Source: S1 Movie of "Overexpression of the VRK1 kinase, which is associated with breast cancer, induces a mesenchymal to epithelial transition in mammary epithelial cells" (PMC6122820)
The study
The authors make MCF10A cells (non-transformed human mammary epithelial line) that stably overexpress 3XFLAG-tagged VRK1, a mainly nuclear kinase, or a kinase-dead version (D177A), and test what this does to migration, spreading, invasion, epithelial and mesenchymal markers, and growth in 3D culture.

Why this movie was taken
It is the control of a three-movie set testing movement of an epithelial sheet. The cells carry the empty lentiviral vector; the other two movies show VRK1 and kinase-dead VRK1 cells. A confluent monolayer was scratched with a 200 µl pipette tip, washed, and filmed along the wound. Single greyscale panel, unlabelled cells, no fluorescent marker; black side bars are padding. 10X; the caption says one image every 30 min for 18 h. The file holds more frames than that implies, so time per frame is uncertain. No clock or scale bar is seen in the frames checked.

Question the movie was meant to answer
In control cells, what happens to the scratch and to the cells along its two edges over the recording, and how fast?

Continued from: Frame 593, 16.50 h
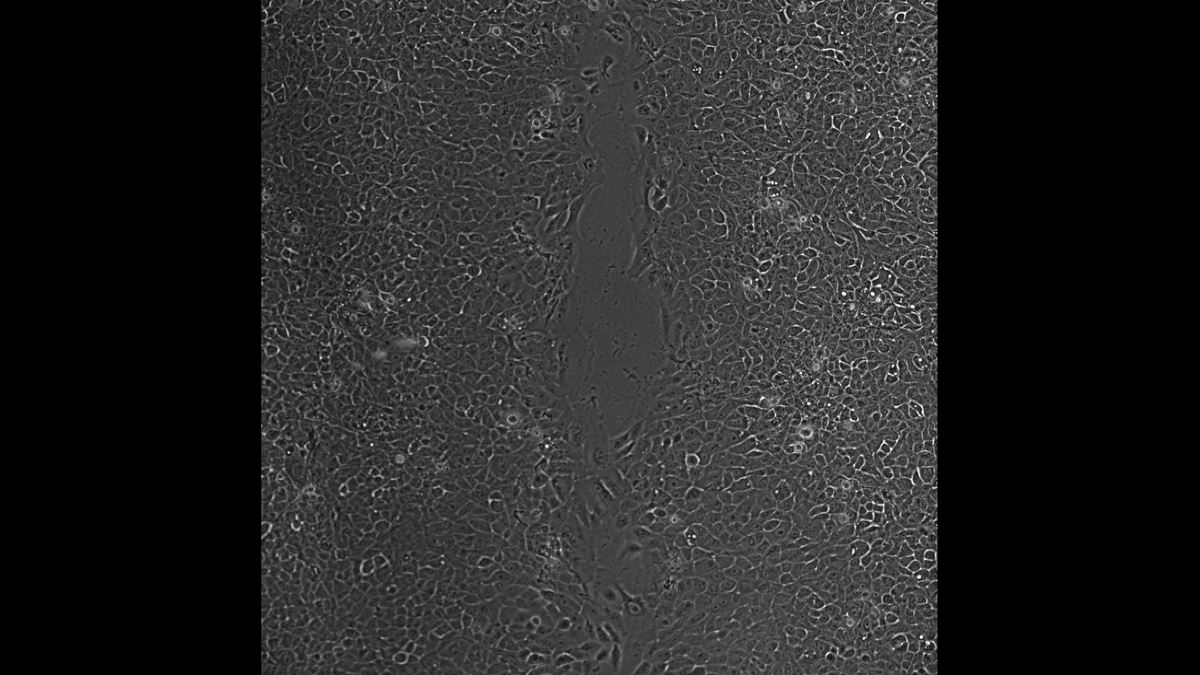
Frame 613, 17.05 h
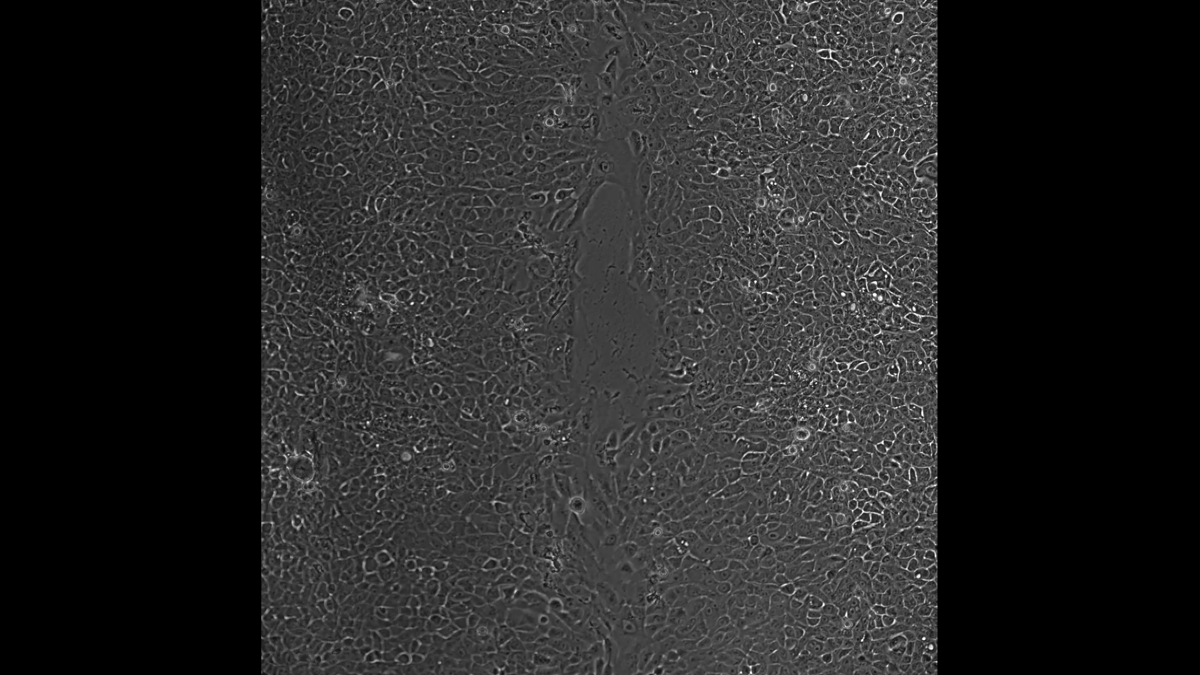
The sheets have now joined, or nearly so, across the upper wound too, leaving one enclosed pocket along roughly a third of the wound's length. Well over nine tenths of the original gap is probably covered. Cells of the left front drove much of this. By the first update, a compact left-edge cell had moved forward with a broad skirt, probably a lamellipodium, whose curved rim now caps the pocket, and left-front cytoplasm above it has met the right margin. The detached cell lies higher, among angular cells bridging the top of the wound, and may be integrating there, although junctions are unresolved and cytoplasm this thin could hide small spaces. In the lower wound, the last visible floor fragments are covered.

The pocket's lower end fills as cells spread up from the bridge, while its middle narrows by about 15%, again suggesting that crawling outweighs any purse-string.

The bright-rimmed ovals on the right margin were down to one at the first update and gone by the second, through re-spreading or division. A round, haloed cell newly sits in the healed lower region, mitotic or detaching. Deep in the left bank, a large rounded structure, perhaps a swollen or vacuolated cell, persists through both updates.

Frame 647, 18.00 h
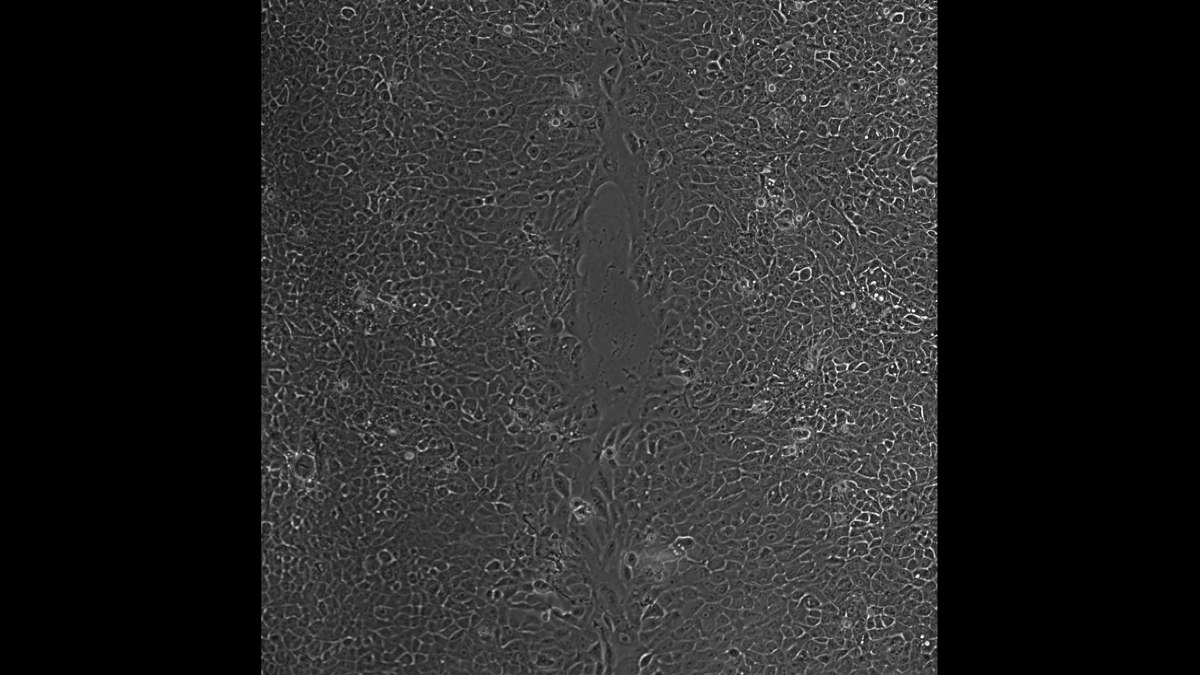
The joined sheets remain connected, and the enclosed pocket is shrinking mostly from its sides, in one visible update. Its middle narrows by roughly 15–25%, while the curved upper rim laid down by the left-front cell hardly moves. A purse-string would be expected to draw in the whole rim, so this uneven advance again favours local crawling. On the left, a newly distinct angular edge cell sits behind a low skirt, probably a lamellipodium, and a small rounded skirt bulges in higher up.

In the healed lower region, the round, haloed cell has become bright and irregular. It could be dividing, blebbing or detaching, as no clear daughters are seen. Two more rounded cells have appeared along the seam, with cause equally uncertain, while spindle neighbours still lie along it, so the seam has not yet regained cobblestone packing.

By the nominal 18 h, then, control cells have covered about 95% of the wound without fully closing it, largely through cohesive spreading and crawling. A few probable divisions were seen along the way, but their share of the closure is unmeasured.

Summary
MCF10A cells close a scratch by spreading and crawling as a largely cohesive sheet. Edge cells probably use actin-rich lamellipodia and new adhesions for traction while junctions couple them to the rows behind, although no molecule was imaged. At 0 h the torn margins were still recoiled. By 1.5 h they had flattened and extended thin skirts, the most distinct halfway down the left margin. Until about 5.5 h both fronts crept forward mainly by edge spreading, while a slow drift toward the wound spread back through the left bank; deep rows on the right at first slid outward and then turned. By 6–7 h cells across both banks drifted toward the wound, fastest near the edge. From about 8 h local leaders formed: a finger at the site of the early left skirt, and stretched, tethered cells on the right. The leaders met midway at about 14–15 h, and the pocket below closed between 16.5 and 17 h. The upper gap was nearly bridged by 17 h. At 18 h one enclosed pocket remained, and elongated cells along parts of the seam showed that cobblestone packing was not fully restored.

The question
In control cells the scratch nearly closes, with both edges advancing mainly as connected sheets and only a few cells separating. About 15–20% of the original gap was covered at 5.5 h, about 40% at 9.5 h, just over three quarters at 14 h and about 95% at 18 h. Closure therefore ran at roughly 3% of the original gap per hour to 5.5 h, 6% to 9.5 h and 8% to 14 h, then slowed to about 4–5% as little gap was left. The rate is only partly answered. The file holds 36 distinct images, which at the stated 30 min puts the last at 17.5 h, so labels can run up to half an hour ahead, and no scale allows µm/h. A few probable divisions were seen, but migration cannot be separated from proliferation, and this control alone cannot show VRK1's effect.

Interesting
First, a cell pulled away from the upper right front (about 14–15 h), crossed most of the gap, alternated between compact and spread shapes, and ended among cells bridging the top of the wound. Cohesion may be reversible. I am fairly sure of the path, unsure of its junctions. The rim capping the last pocket came from a different cell, of the left front. Mosaic membrane labelling with E-cadherin–GFP would test this.

Second, drift toward the wound reached deeper rows over about six hours, before closure was fastest. Coordinated motion spreading backward from the edge is known from other wounded sheets (PMC4109844). Junctional pull, ERK waves or proliferation could drive it here. I am confident of the order, not the cause. Velocimetry with an ERK reporter, with and without mitotic inhibition or E-cadherin blockade, would separate these.

Third, floor fragments mostly vanish from view once cells cover them, while dark, crinkled clumps ride within both banks toward the seam. The left clumps were at the margin within the first hours, so they are probably wound debris carried by the sheet, perhaps with gathered fragments added, and some "dark edge bodies" may have been such debris. Confidence is low on what the clumps are. Labelling the debris and using confocal imaging would test it.

